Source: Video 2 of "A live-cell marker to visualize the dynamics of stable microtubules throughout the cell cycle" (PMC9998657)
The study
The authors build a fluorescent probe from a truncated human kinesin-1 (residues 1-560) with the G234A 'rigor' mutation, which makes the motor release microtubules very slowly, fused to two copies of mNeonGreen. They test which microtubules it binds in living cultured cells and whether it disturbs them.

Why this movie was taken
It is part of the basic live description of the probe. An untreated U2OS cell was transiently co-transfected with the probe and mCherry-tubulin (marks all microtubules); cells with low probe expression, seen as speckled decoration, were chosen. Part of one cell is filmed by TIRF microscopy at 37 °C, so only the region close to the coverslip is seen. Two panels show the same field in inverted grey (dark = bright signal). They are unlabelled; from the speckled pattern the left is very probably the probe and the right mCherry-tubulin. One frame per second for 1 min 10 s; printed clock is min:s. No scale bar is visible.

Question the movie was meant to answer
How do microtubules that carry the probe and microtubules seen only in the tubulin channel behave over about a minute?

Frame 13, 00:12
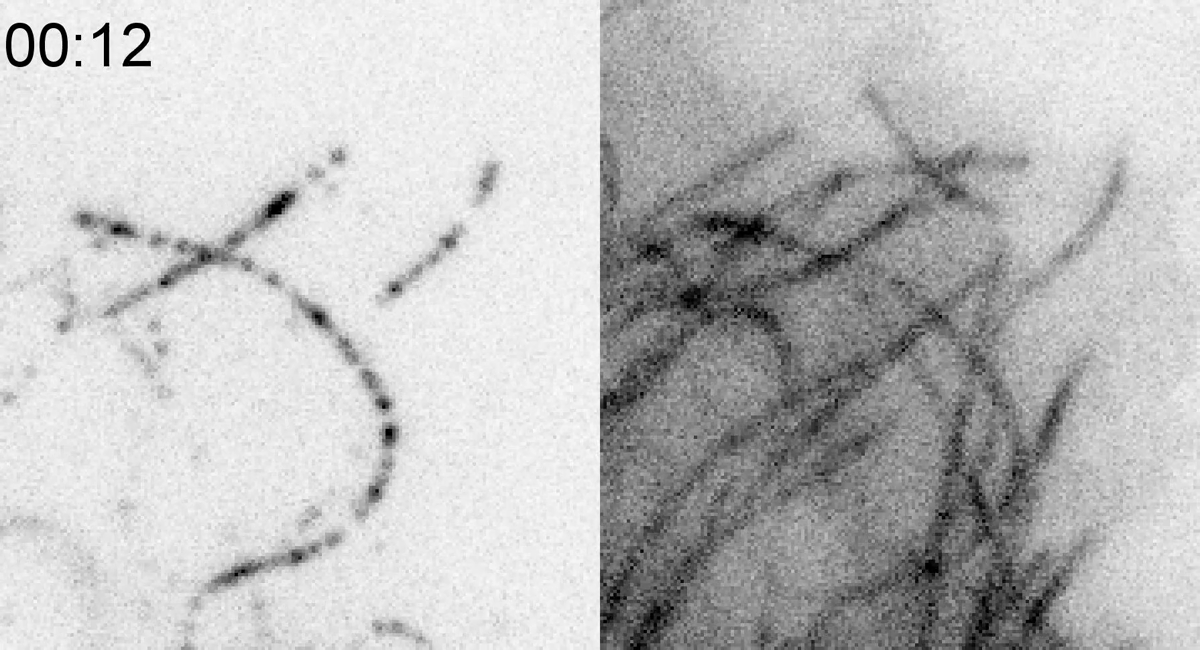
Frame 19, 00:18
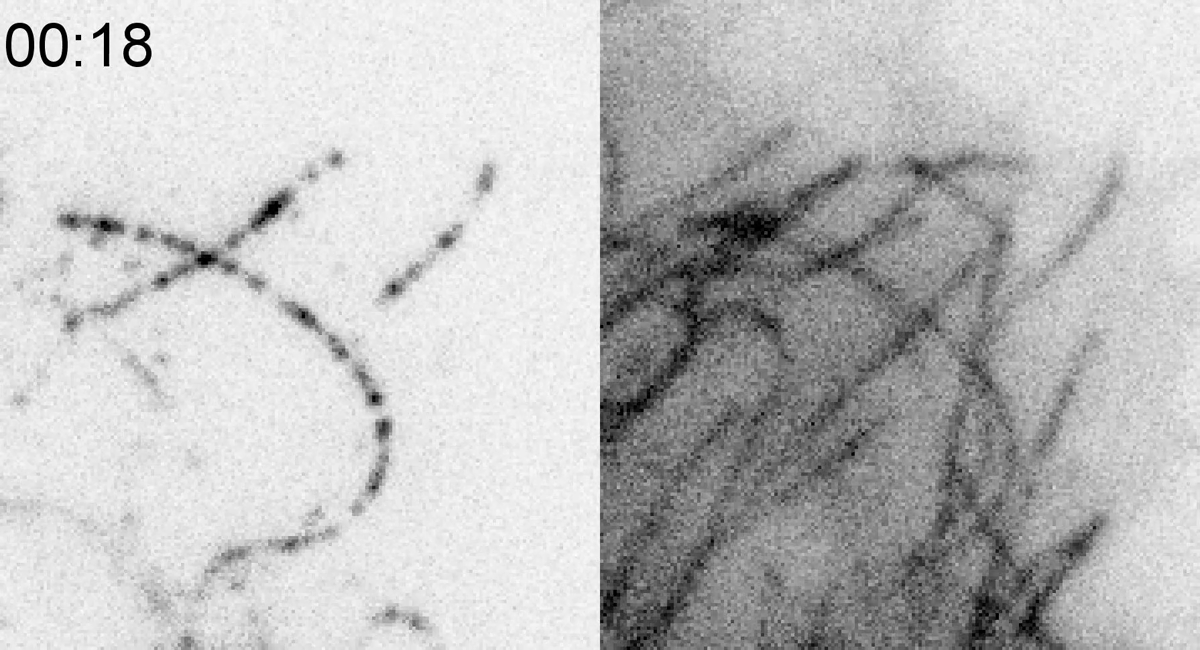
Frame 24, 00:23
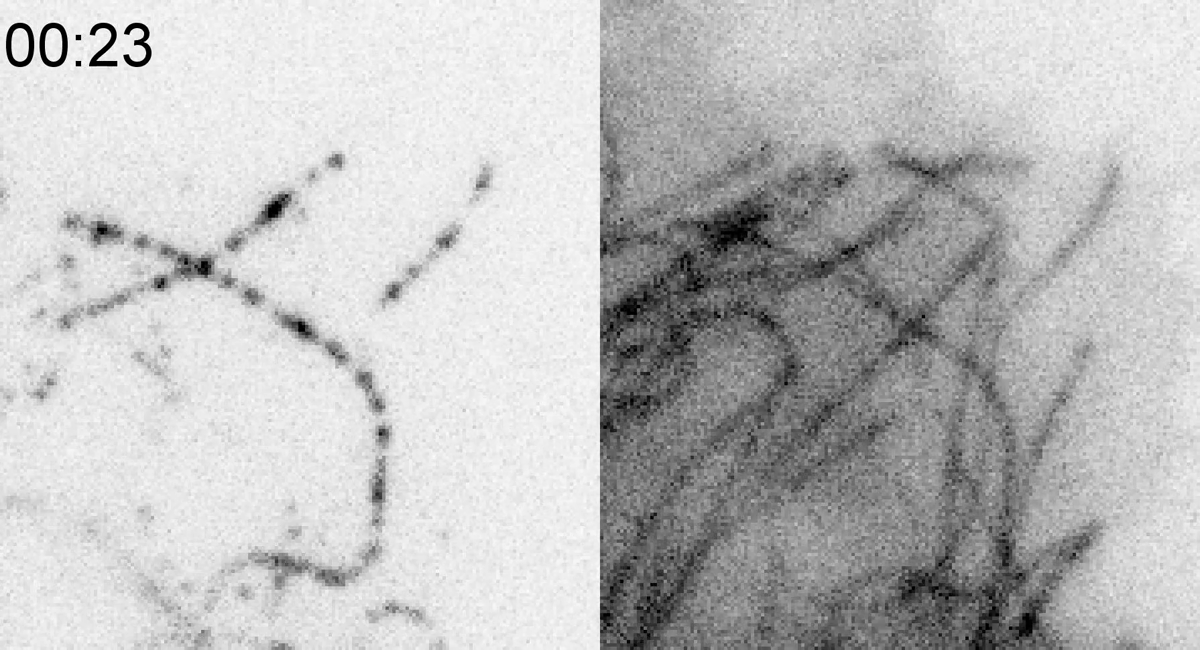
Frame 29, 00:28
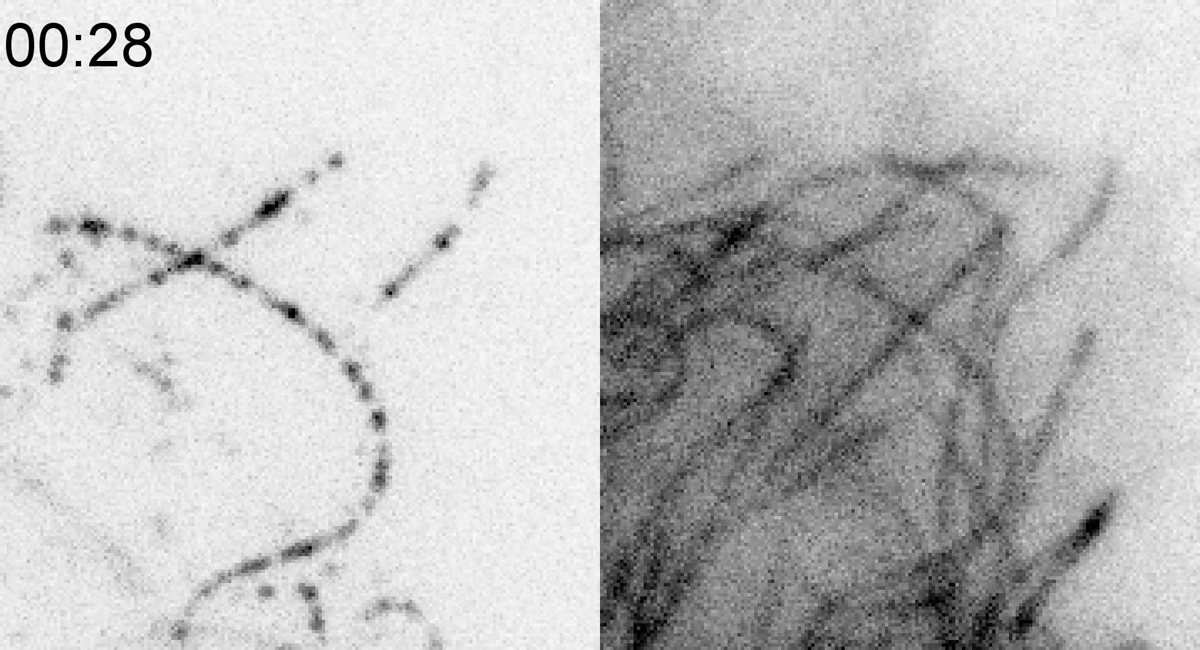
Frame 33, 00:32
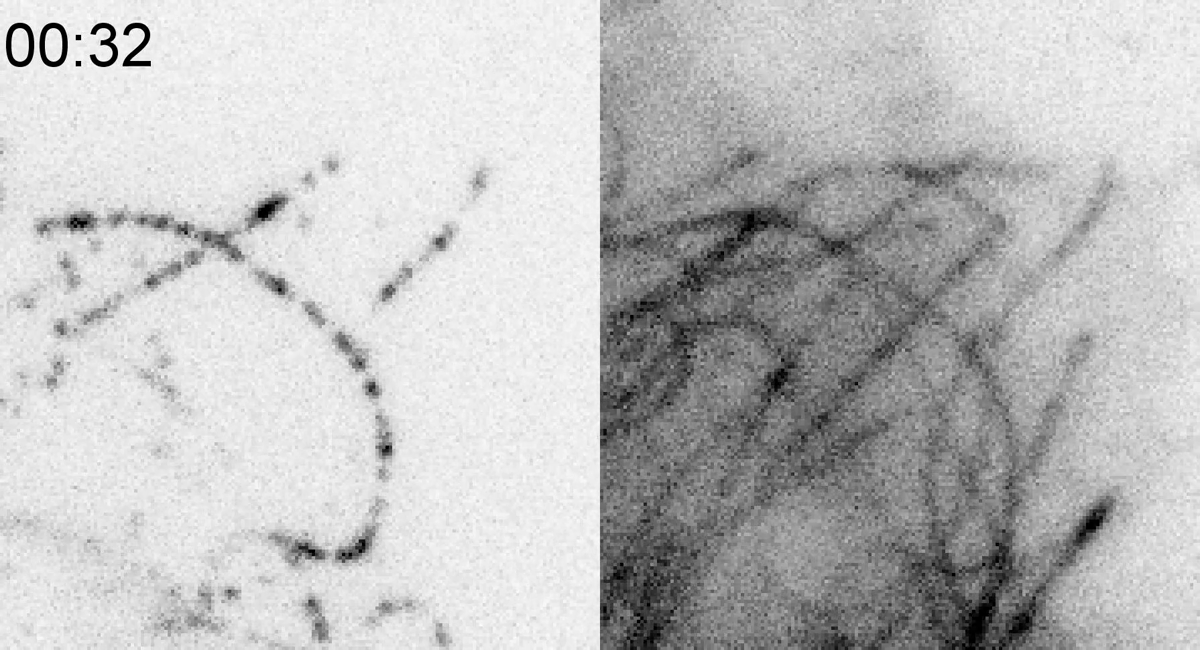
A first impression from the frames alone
A probe-marked, non-growing microtubule slides lengthwise in bursts and reverses direction within seconds. Seen: speckles on the upper limb and arc shift together in unchanged order, inward until about 00:22, back toward the lower arm at 00:22-00:25, then inward again with the largest steps near 00:26-00:27 and 00:29-00:30. The crossing microtubule moves little meanwhile. Established: rigor kinesin-1 should stay bound, so its speckles can mark the lattice. Inference: the polymer itself is being transported, with opposing forces switching dominance. The stable subset would then be a mobile mechanical element as well as a long-lived track. The rigor motor should not drive sliding by walking, so another motor or actomyosin is more likely.

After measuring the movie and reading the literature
A stable microtubule slides and briefly backs up
One long-lived microtubule in one human cell slid about one and a third micrometres lengthwise in short bursts and once backed up by roughly a third to half a micrometre over three seconds; the source paper already reports and plots this kind of sliding for other microtubules carrying the same probe, but does not mention the backing up.

What is untested comes first. No movie inhibits a motor, filament polarity is unknown, and the tubulin channel gave no usable landmarks: its best alignment was at half, not full, co-movement. The cause of the movement is therefore inference.

What is seen concerns one long curved microtubule in one cell, sparsely coated with a tightly bound kinesin marker. I traced it in all 71 frames and plotted its speckles against time. The upper limb, middle and arc, registered separately, differ from one common shift by at most 1 pixel during the reversal, and the labelled upper end keeps its place in the pattern. So the polymer moves, and that end does not grow or shrink.

The reader's timing is right. The filament creeps inward, nearly pauses, moves backward between 22 and 25 s by 16 pixels at the upper limb and 26 at the arc (about 0.3-0.5 um), then resumes inward with its largest steps at 26-27 s and 29-30 s, at 0.2-0.4 um/s (scale). A separate short microtubule and the bright spot on the crossing one move no more than 2 pixels during the reversal.

Sliding and bending are mixed. Only about 60% of the arc's apparent reversal is whole-filament sliding, and a later return of the arc (frames 36-45) is nearly all bending. Long-range pattern matching is weaker, 0.53 from first to last frame. The lower arm buckles as the reversal starts, and the bending measure rises rather than falls, though noisily; this speaks weakly against simple recoil. Opposing forces taking turns is one possibility among several.

One microtubule was measured in one other movie. In Video 4 it moves in bursts and then slides back 11-13 half-scale pixels, about 0.25-0.3 um, equally at five points, while background puncta shift about 1 pixel; a whole-image shift disagreed but is dominated by moving filaments.

The source paper already makes the main point: sliding at about 0.7 um/s, a stepwise kymograph, a histogram of 115 events in 42 cells, and in the review file the argument that speckles moving together mean the whole microtubule moves. Its Fig. 3A stills from this movie skip the reversal. Work in LLC-PK1 cells shows lengthwise transport in either direction with pinning and relaxation, dependent on dynein and not visibly on myosin.

What is left as new is small: a measured brief reversal in one microtubule here and one in Video 4. It is real, but an additional case of a known behaviour.

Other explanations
Two opposing motor sets switching dominance: compatible with the reversal; polarity and inhibition tests cannot be run; 20% as the main cause. 
Passive elastic recoil alone: for, about 40% of the arc's apparent reversal is shape change. Against, the bending measure of the traced part rises at the onset (0.14 at frame 23, 0.30 at frame 24), but its scatter is large and its correlation with the steps is only 0.25; 15%. 
Actomyosin flow: neighbouring filaments do not follow; the authors argue from speed, but this event (0.2-0.4 um/s) is slower than their 0.7 um/s mean, so the speed argument is weaker here; 10%. 
Probe walking on a still lattice: spacing residual 1 px or less, the labelled end and the buckled shape move with the speckles, but tubulin landmarks did not confirm it; 3%. 
Drift or registration artefact: under 2% for the main movie. Growth or treadmilling: under 2% (fixed end and spacing).

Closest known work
Nearest opened: PMC9998657 (source): same probe, cells, fiducial logic, stepwise sliding and speeds. Left as new: only the measured brief reversal, in 1 microtubule of Video 2 and 1 of Video 4. 
PMC4790857 (opened by keyword passages): bleached marks in LLC-PK1 cells show lengthwise transport toward transient pinning points and relaxation onward or back; bends form by transport in either direction; the directional bias and bend frequency fall with dynein inhibition, myosin inhibition has no observable effect. Differs: growing microtubules, other cell type. So movement in both directions is itself known. 
PMC13015778 (opened by keyword passages): review stating that microtubules slide in many cell types; cites Kulic et al. 2008, which I did not find or read. 
PMC3762337 (abstract in search results only): dynein slides antiparallel microtubules in vitro, motors pause and reverse. 
PMC11471893 (abstract in search results only): follow-up on lattice spacing.

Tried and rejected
Tubulin-channel fiducials: best alignment at half the probe offset (0.27) rather than full (0.17); probe 0.79 at full. Crossing microtubules probably dominate; not confirmed either way. 
Bending measure as a recoil test: correlation with tangential step 0.25; inconclusive. 
Automatic end finding failed in several frames; replaced by waypoint tracing. 
Pixel size 0.01625 um replaced by the scale-bar value. 
Video 4 drift from moving filaments and whole-image registration was inconsistent; replaced by puncta and cell edge. 
Drift and independent probe movement tested and rejected for the main movie.

